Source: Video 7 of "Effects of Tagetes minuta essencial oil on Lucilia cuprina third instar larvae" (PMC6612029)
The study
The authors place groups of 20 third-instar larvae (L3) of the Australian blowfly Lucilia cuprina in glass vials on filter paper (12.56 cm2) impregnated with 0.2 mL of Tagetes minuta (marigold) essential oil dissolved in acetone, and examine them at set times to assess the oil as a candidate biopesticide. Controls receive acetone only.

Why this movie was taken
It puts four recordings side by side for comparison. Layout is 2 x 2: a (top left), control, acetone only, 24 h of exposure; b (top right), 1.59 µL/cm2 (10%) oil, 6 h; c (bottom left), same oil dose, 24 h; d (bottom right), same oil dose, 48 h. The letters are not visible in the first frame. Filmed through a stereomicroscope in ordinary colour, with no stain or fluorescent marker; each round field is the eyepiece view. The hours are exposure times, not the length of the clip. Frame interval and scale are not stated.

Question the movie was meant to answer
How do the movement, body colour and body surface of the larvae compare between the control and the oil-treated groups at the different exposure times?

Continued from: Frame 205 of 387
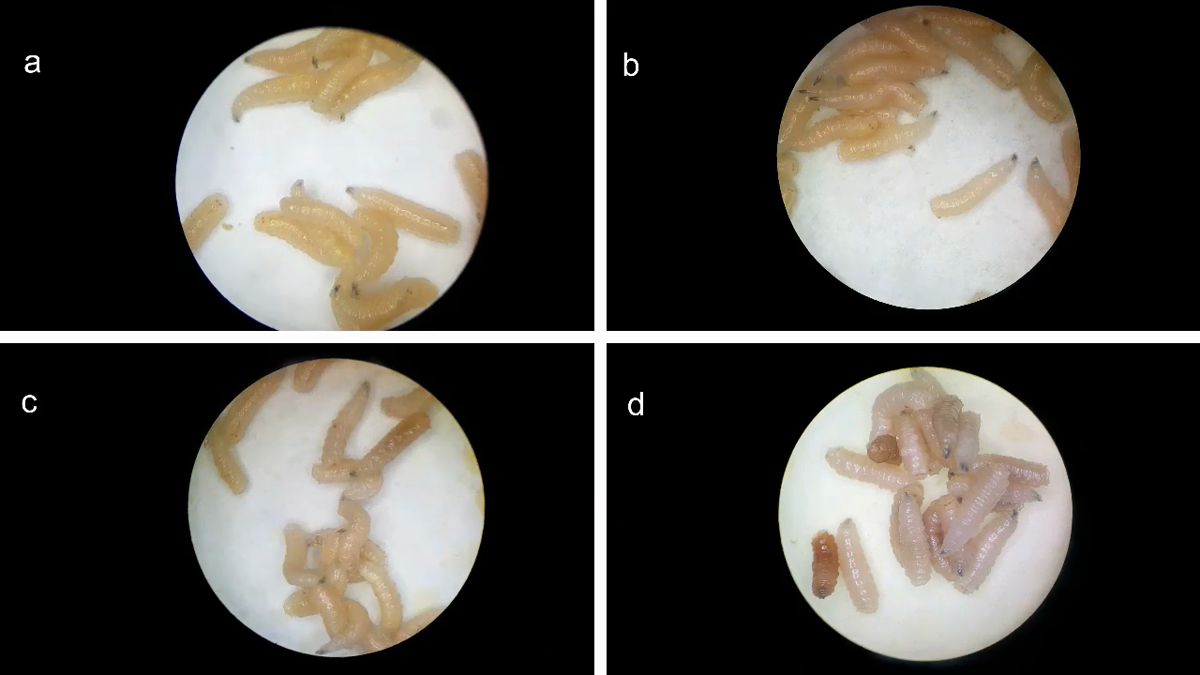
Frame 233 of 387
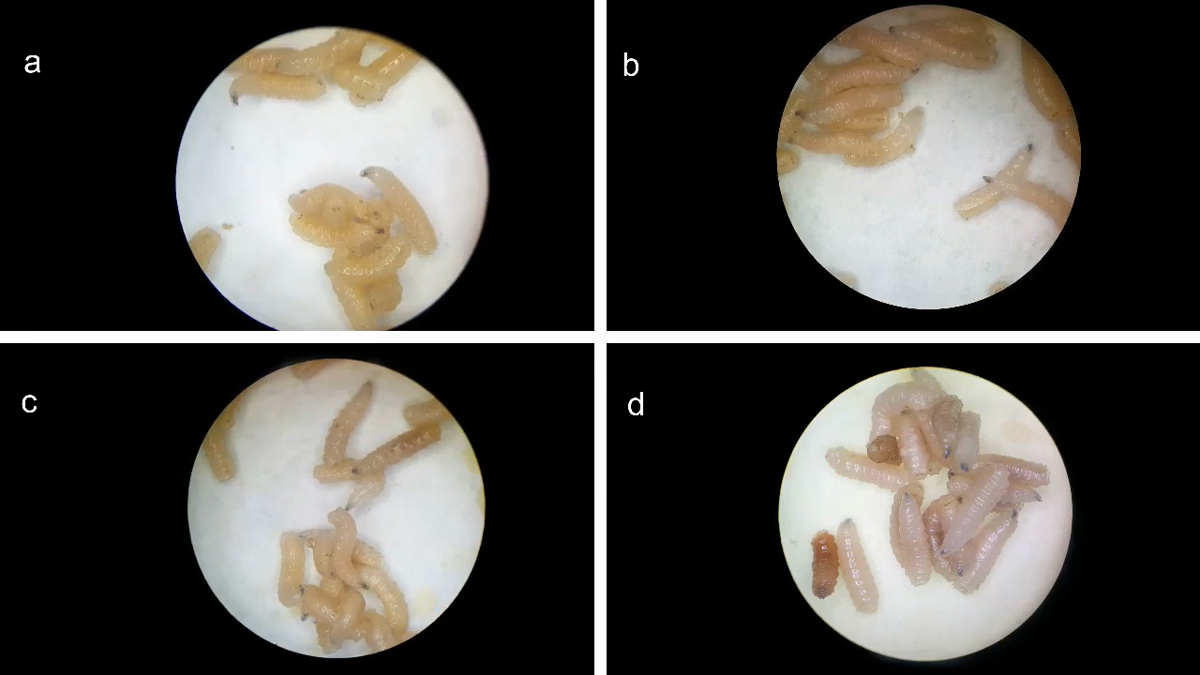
The control larvae are packing into a tighter lower aggregation, and the steps suggest that touch from neighbours steers their bending. One larva extends its narrowed front end into open space, then curls it back over a neighbour. That neighbour swings its dark-tipped head down, then reaches across to the larvae beside it, and the two fold in against them. The larva at the cluster's side also swings alongside, so several animals contribute. In the upper group, a larva straightens from its curve, then shortens and hooks its tip.

At 6 h, the edge larva extends its head across the solitary larva and stays in contact, while the solitary one shifts only slightly, so contact does not trigger obvious escape.

At 24 h, the larva bridging the two groups withdraws, and the pale larva beneath the darker one narrows its front end and points its dark tip into the gap. Two separate dark tips are now visible, this one and the darker larva's own, which rests on the pale larva's back. The darker larva tilts flatter without clear lengthening, so it keeps a larva's slender, tapered form but shows no crawling of its own.

At 48 h no body moves.

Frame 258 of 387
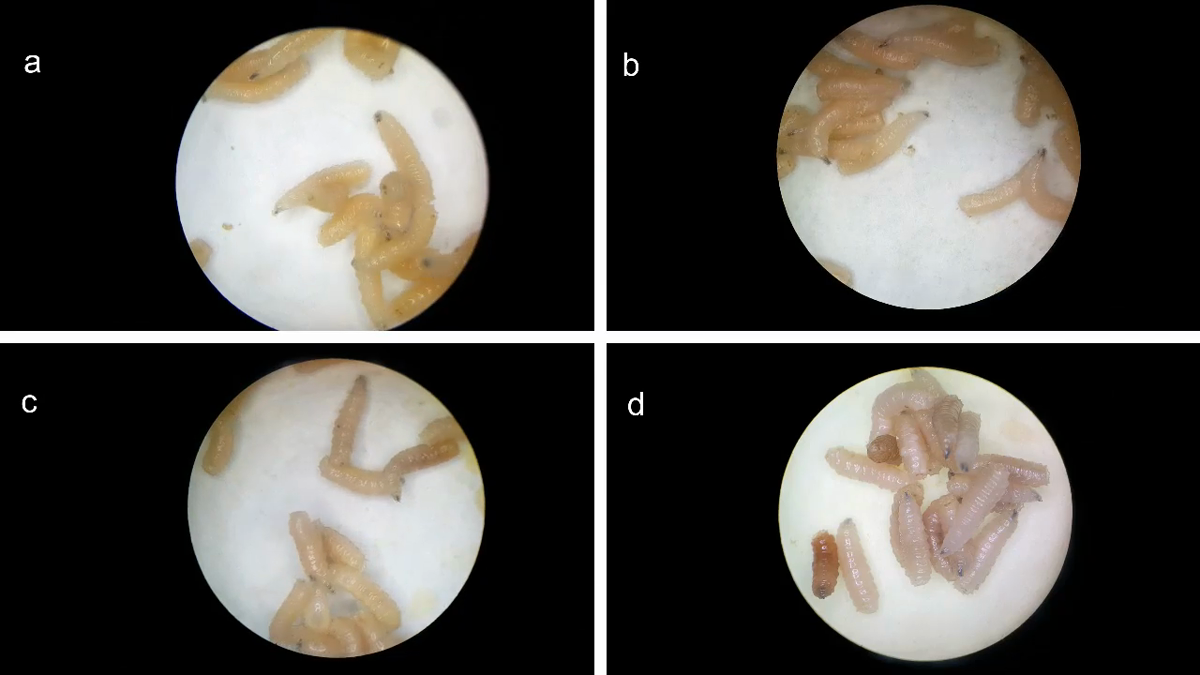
The control larvae switch from packing inward to reaching outward, so touch does not hold the aggregation together for long. The larva at the cluster's side first hooks its dark-tipped head onto its neighbours. It then straightens and narrows into a long reach into open ground, probably by releasing one-sided contraction and squeezing fluid forward. A second larva narrows its head outward on the opposite side, while one below crawls toward the field edge and meets newcomers. The upper group also separates.

At 6 h, the solitary larva and its visitor stay in contact with small bends, while clustered larvae keep shifting.

At 24 h, the lower larvae curl inward and regroup. The darker larva's narrow, dark-tipped front end slides off its neighbour's back and hooks down over its side, while the pale larva draws its own head underneath. The darker larva's length stays about the same but its front segments now bend sharply, so its cuticle has not hardened into a puparium. Its own muscles or the pale larva turning beneath it could produce the bend.

At 48 h no body moves.

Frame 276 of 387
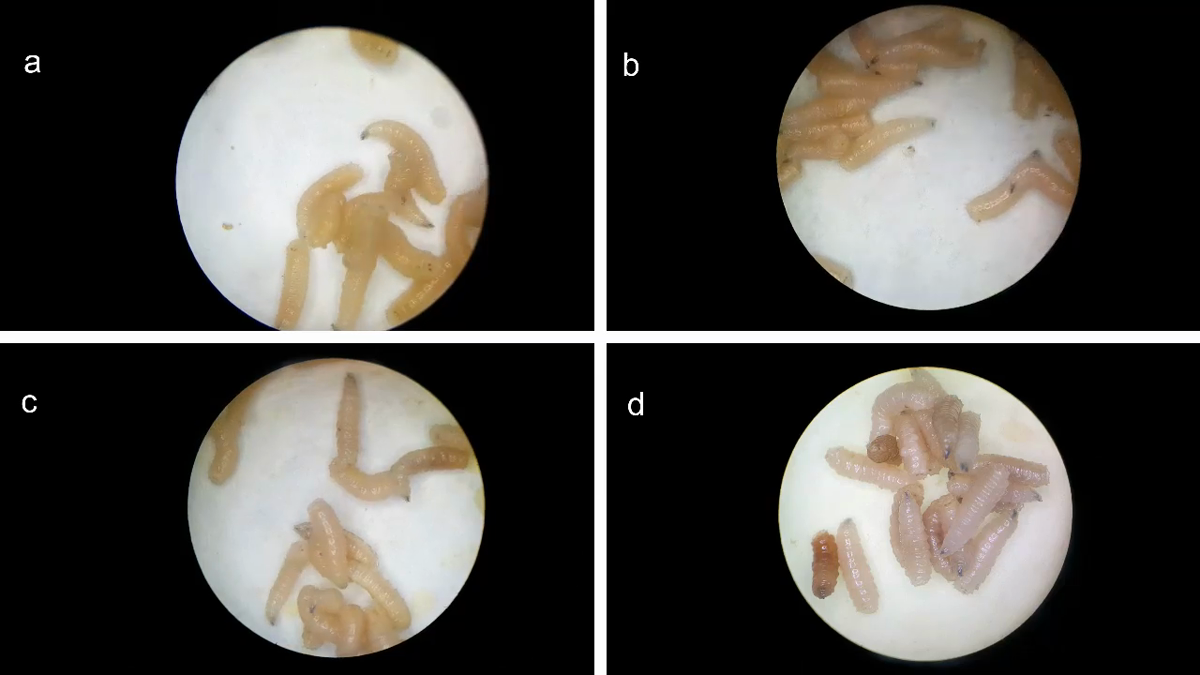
The control larvae are using fluid-driven extension to search with the head, then turning it by one-sided contraction. The larva reaching into open ground first squeezes its front half into a long, fine cone, then shortens it and sweeps the head sideways until the whole body arches. A newcomer moves in from the field edge and meets the left-reaching larva, whose head bends down to the contact and stays there as its body folds. Touch probably guides this, though a chance meeting would look similar. Most of the upper group leaves view.

At 6 h, the visitor shifts its head along the solitary larva, which tilts slightly without leaving.

At 24 h, the edge larva hooks and reopens, and the lower group splits into a straightened larva and a tight coil. The darker larva keeps its narrow front end hooked over the pale larva and curves gently behind it. A body that can bend like this is not a hardened puparium, even if the pale larva curving beneath it does the bending.

At 48 h no body moves.

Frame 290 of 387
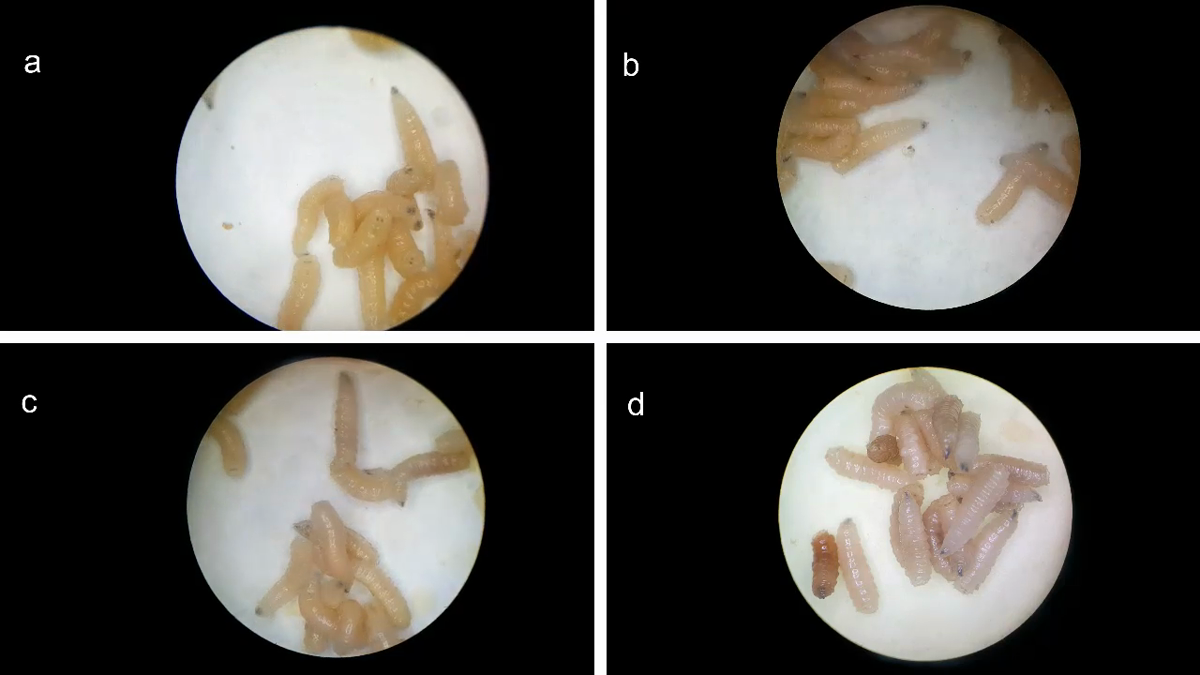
The control larvae's motor circuits release one-sided contraction and replace it with whole-body extension. The arched larva first hooks its dark-tipped head more tightly, then straightens and narrows into a long cone, probably as its bending muscles relax and body fluid moves forward. A newcomer beside it reaches in from the field edge, then shortens into a blunt body. The folded larva opposite extends its head and curls it onto a neighbour, while others bend into the cluster, so searching and regrouping run side by side.

At 6 h, the visitor lifts its head along the solitary larva and shifts across it; a clustered larva stretches its front end, then shortens.

At 24 h, activity is uneven: the edge larva draws back and the lower coil rearranges, but the upper group, including the darker larva, nearly holds its pose. Having moved earlier, these animals may simply be pausing, so this stillness cannot be read as paralysis.

At 48 h no body moves.

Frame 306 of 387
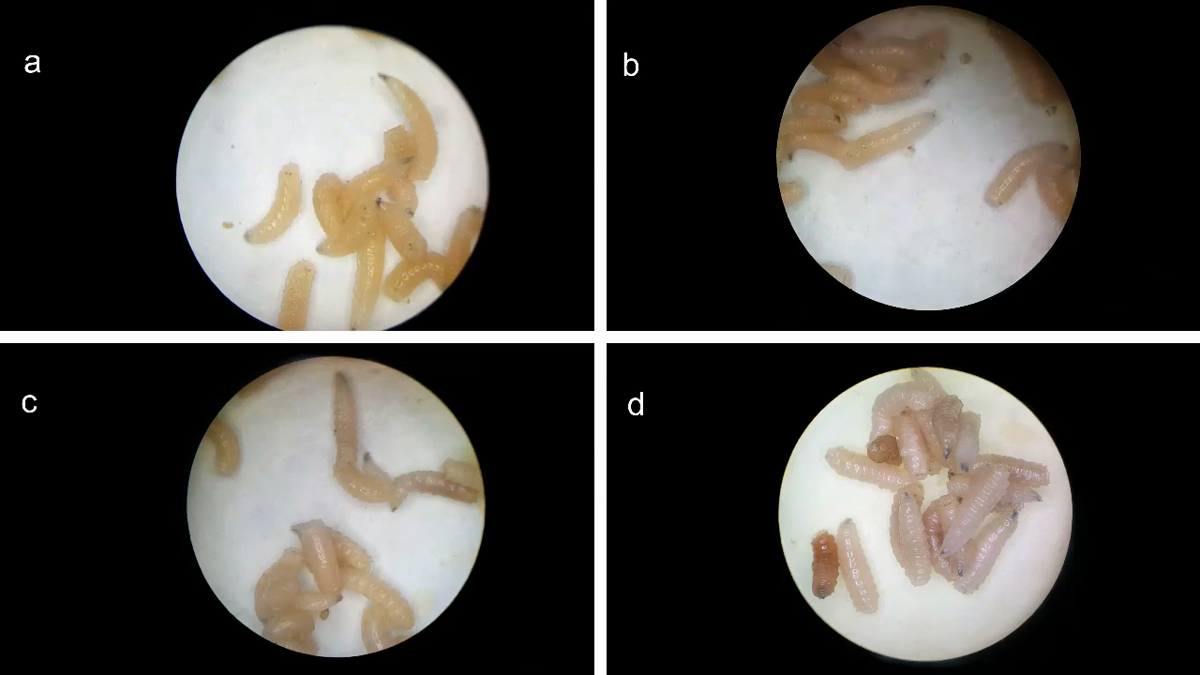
A control larva now completes a full locomotor cycle, exploration followed by travel. The larva that had kept its head against a neighbour releases that contact, swings the head outward and extends it over open ground. Its rear then follows until the whole body is clear of the cluster, so contact did not hold it there. Probably the front segments find grip with the mouth hooks before a contraction wave draws up the rear. The upper larva hooks into a tight arch and partly reopens, while a narrow head emerges from the cluster, lifts and then reaches toward it.

At 6 h, the visitor's head withdraws from on top of the solitary larva, which stays near its place, and a clustered larva lengthens.

At 24 h, the lower coil bunches inward and the upper group's pause ends. The pale larva beneath the darker one lifts its dark-tipped head free on the far side. The darker larva keeps its own front end hooked over it but arches as its rear swings down by about a third of a body length. No neighbour visibly strikes that rear, so its own muscles probably contribute, although the pale larva moving beneath could lever it.

At 48 h no body moves.

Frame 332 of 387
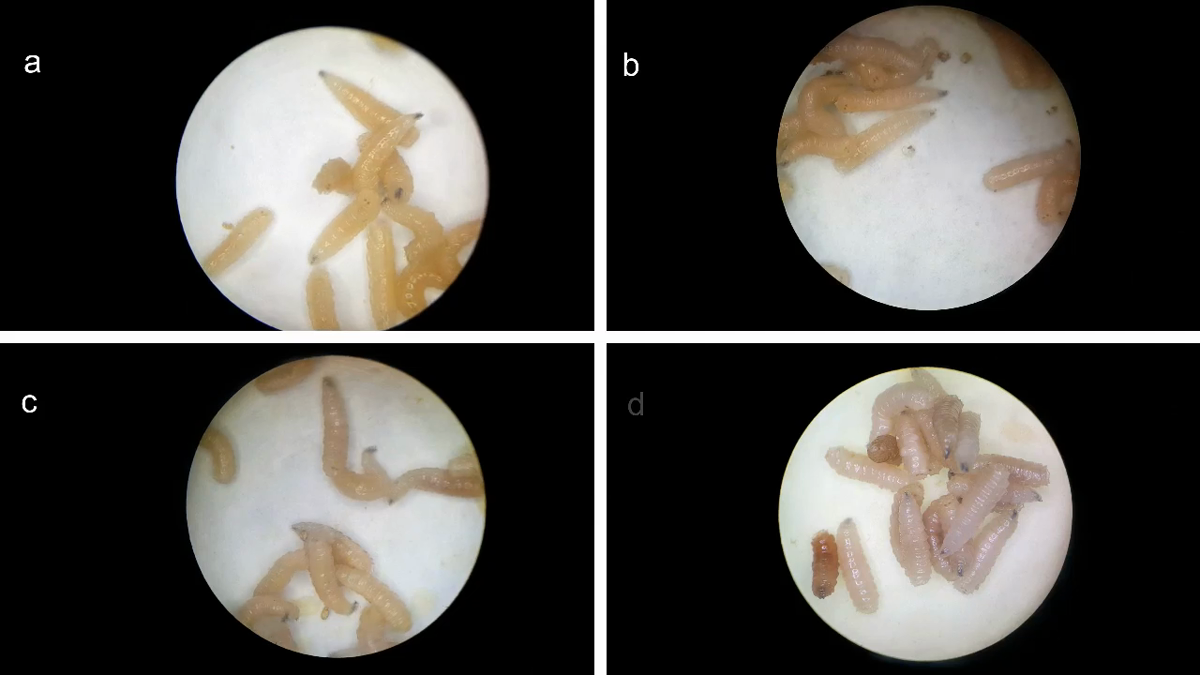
The control larvae's motor circuits now drive directed crawling and local head searching in different animals at once. The larva that left the cluster lengthens, narrows and travels dark tip first to the field edge, its rear following. This fits waves of segmental contraction with the mouth hooks gripping ahead. The upper larva straightens from its arch and sweeps its head to the opposite side, while two clustered larvae extend in opposite directions. Another raises its dark-tipped front end nearby, then withdraws it.

At 6 h, an edge larva straightens its bend and a clustered one pushes its head out beside a neighbour, so bending and extension both persist.

At 24 h, the lower coil opens, leaving a gap between bodies, so these muscles still relax. The pale larva beside the darker one raises its dark-tipped head and curls it, while the darker larva flattens out of its arch with its front end still hooked over the pale body.

At 48 h no body moves; this fits death or deep paralysis. The light in that recording drifts slightly while the bodies stay fixed, so it is probably live footage and not a held image.

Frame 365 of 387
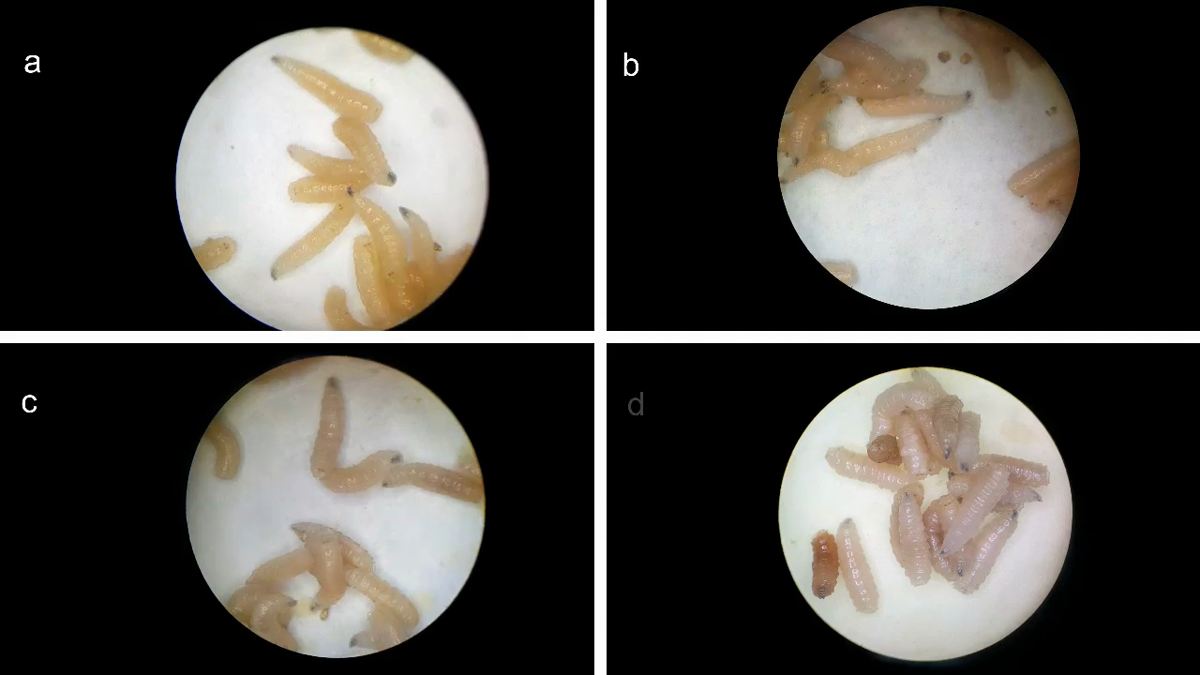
The control larvae's motor circuits complete one crawl while other animals search locally. The larva that reached the field edge carries its body outward until only its blunt rear remains, as expected of repeated contraction waves. In the cluster, a larva hooks its head upward, straightens, then swings it outward, while the upper larva sweeps its head down toward its neighbours. At the edge, another uncoils a narrow front end, extends it and bends it again. Bodies fan apart, yet several ends still meet, so contact and independent movement coexist.

At 6 h, clustered larvae bend and separate, and the once nearly stationary solitary larva moves partly out of view, so its earlier lack of travel was not fixed.

At 24 h, the darker larva's front end comes free of the pale larva and straightens into a tapered, dark-tipped cone, clearly a larval head. Muscle action or elastic recoil after release could do this. The pale larva then swings its head over and down onto the darker one's front end, probably through one-sided contraction. A lower larva shortens, so movement persists but stays mostly local.

At 48 h no body moves.

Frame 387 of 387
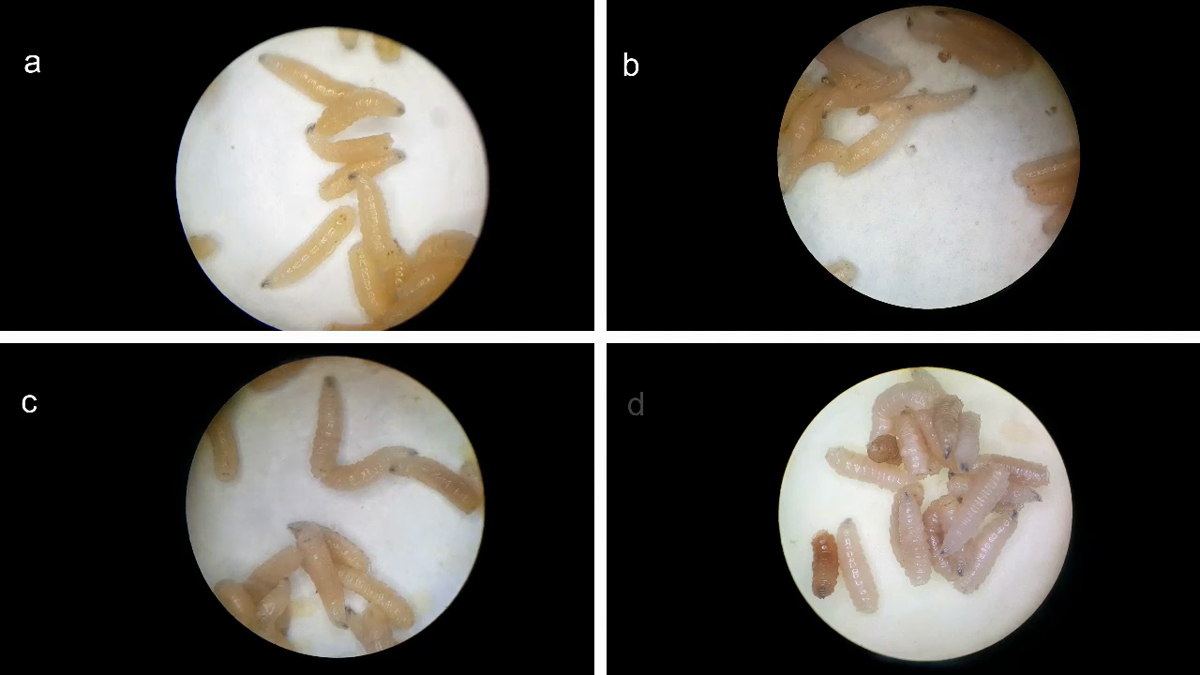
The control larvae's motor circuits produce a full reversal of posture: the larva whose head pointed down into the cluster coils until its dark tip lies within the loop, then quickly uncoils and stretches along the larva above. Probably strong one-sided contraction gives way to relaxation and fluid-driven extension. Its neighbour hooks its head toward the coil, and an edge larva reaches out, then folds away.

At 6 h, the clustered larvae bend together and others enter at the edge. At 24 h, a lower larva lengthens its front end downward, another reaches in beside it and an edge larva straightens. The darker larva tilts a little, keeping its head against the pale larva's head, so activity persists unevenly.

At 48 h no body moves. Across the recordings, movement is lost between 24 and 48 h of oil, alongside pinkish, more ridged bodies and two brown ones. This fits death or deep paralysis with fluid loss or tissue breakdown, but without a 48 h control in this comparison, ageing or starvation cannot be excluded from these four views alone, nor the brown bodies identified.

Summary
A blowfly maggot moves as a hydrostatic skeleton: body-wall muscles squeeze nearly constant fluid to lengthen, shorten or bend the body. Mouth hooks probably provide grip, and nerve-cord circuits probably time the waves. With no time scale given, I use frame numbers. Control larvae searched with narrowed heads, folded, crawled and repeatedly formed and left clusters, packing head to head by frame 205 and more tightly by 233, then reaching outward again. One left the cluster over frames 290 to 306 and crawled to the field edge by 365. At 6 h of oil, larvae still bent, extended and changed places; one lone animal travelled little until late. At 24 h, larvae still coiled, reached and regrouped, but movement was mostly local and uneven. The darker larva there kept a slender body with a dark-tipped head, bent its front end over a pale neighbour (233 to 258) and came free of it (332 to 344), so it is not a puparium. How much it drove itself is unclear. At 48 h no body changed pose from frame 1 to 387, which fits death or deep paralysis.

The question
The movie answers this partly. Movement is clearest: over every ten frames the larvae's combined outline changed by about 35% in controls, 17% at 6 h and 22% at 24 h. The 7% at 48 h is image noise, since no body shifted measurably. Movement therefore falls before 48 h and then stops, though crowding and unknown playback speeds limit the 6 and 24 h comparison. Controls are straw-coloured and plump; 6 h larvae are similar or slightly duller; 24 h larvae are less yellow, with one clearly darker animal; most 48 h bodies are greyish pink, with about half the yellowness of controls, and two are brown. Surface looks most ridged at 48 h, but resolution hides fine damage. No 48 h control appears in this comparison. A companion control recording, probably the 48 h one, shows straw-coloured larvae moving as much as these controls, beside one puparium. If so, ageing alone does not explain the stillness. Turmeric-leaf oil likewise darkened and slowed this species (PMC6251368).

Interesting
1. Two brown bodies lie among the pinkish ones at 48 h. The one seen side-on is about 70% as long as its neighbour, little wider, unevenly brown and deeply grooved, whereas the companion control's puparium is a smooth, orange-brown barrel. This favours larvae that contracted and darkened, or failed pupariation, over normal puparia; confidence is moderate. Dissection, case hardness and adult emergence would help, as would following marked dark larvae from 24 h.

2. Most pale bodies at 48 h lie extended, not tightly coiled. This could mean that muscles relaxed before or at death, favouring flaccid over spastic failure. Confidence is low, because posture can change after death. Continuous filming from 24 to 48 h, touch tests, heartbeat checks and neuromuscular recordings could test it.

3. Larvae remain in contact at 24 h of oil, when long crawls look scarcer; the darker larva stays against the same pale neighbour almost throughout. Contact-seeking may survive better than travel, or weak larvae may simply fail to disperse. Confidence is low to moderate. Tracking marked larvae from scattered starts, with equal densities and matched-age controls, would separate these.

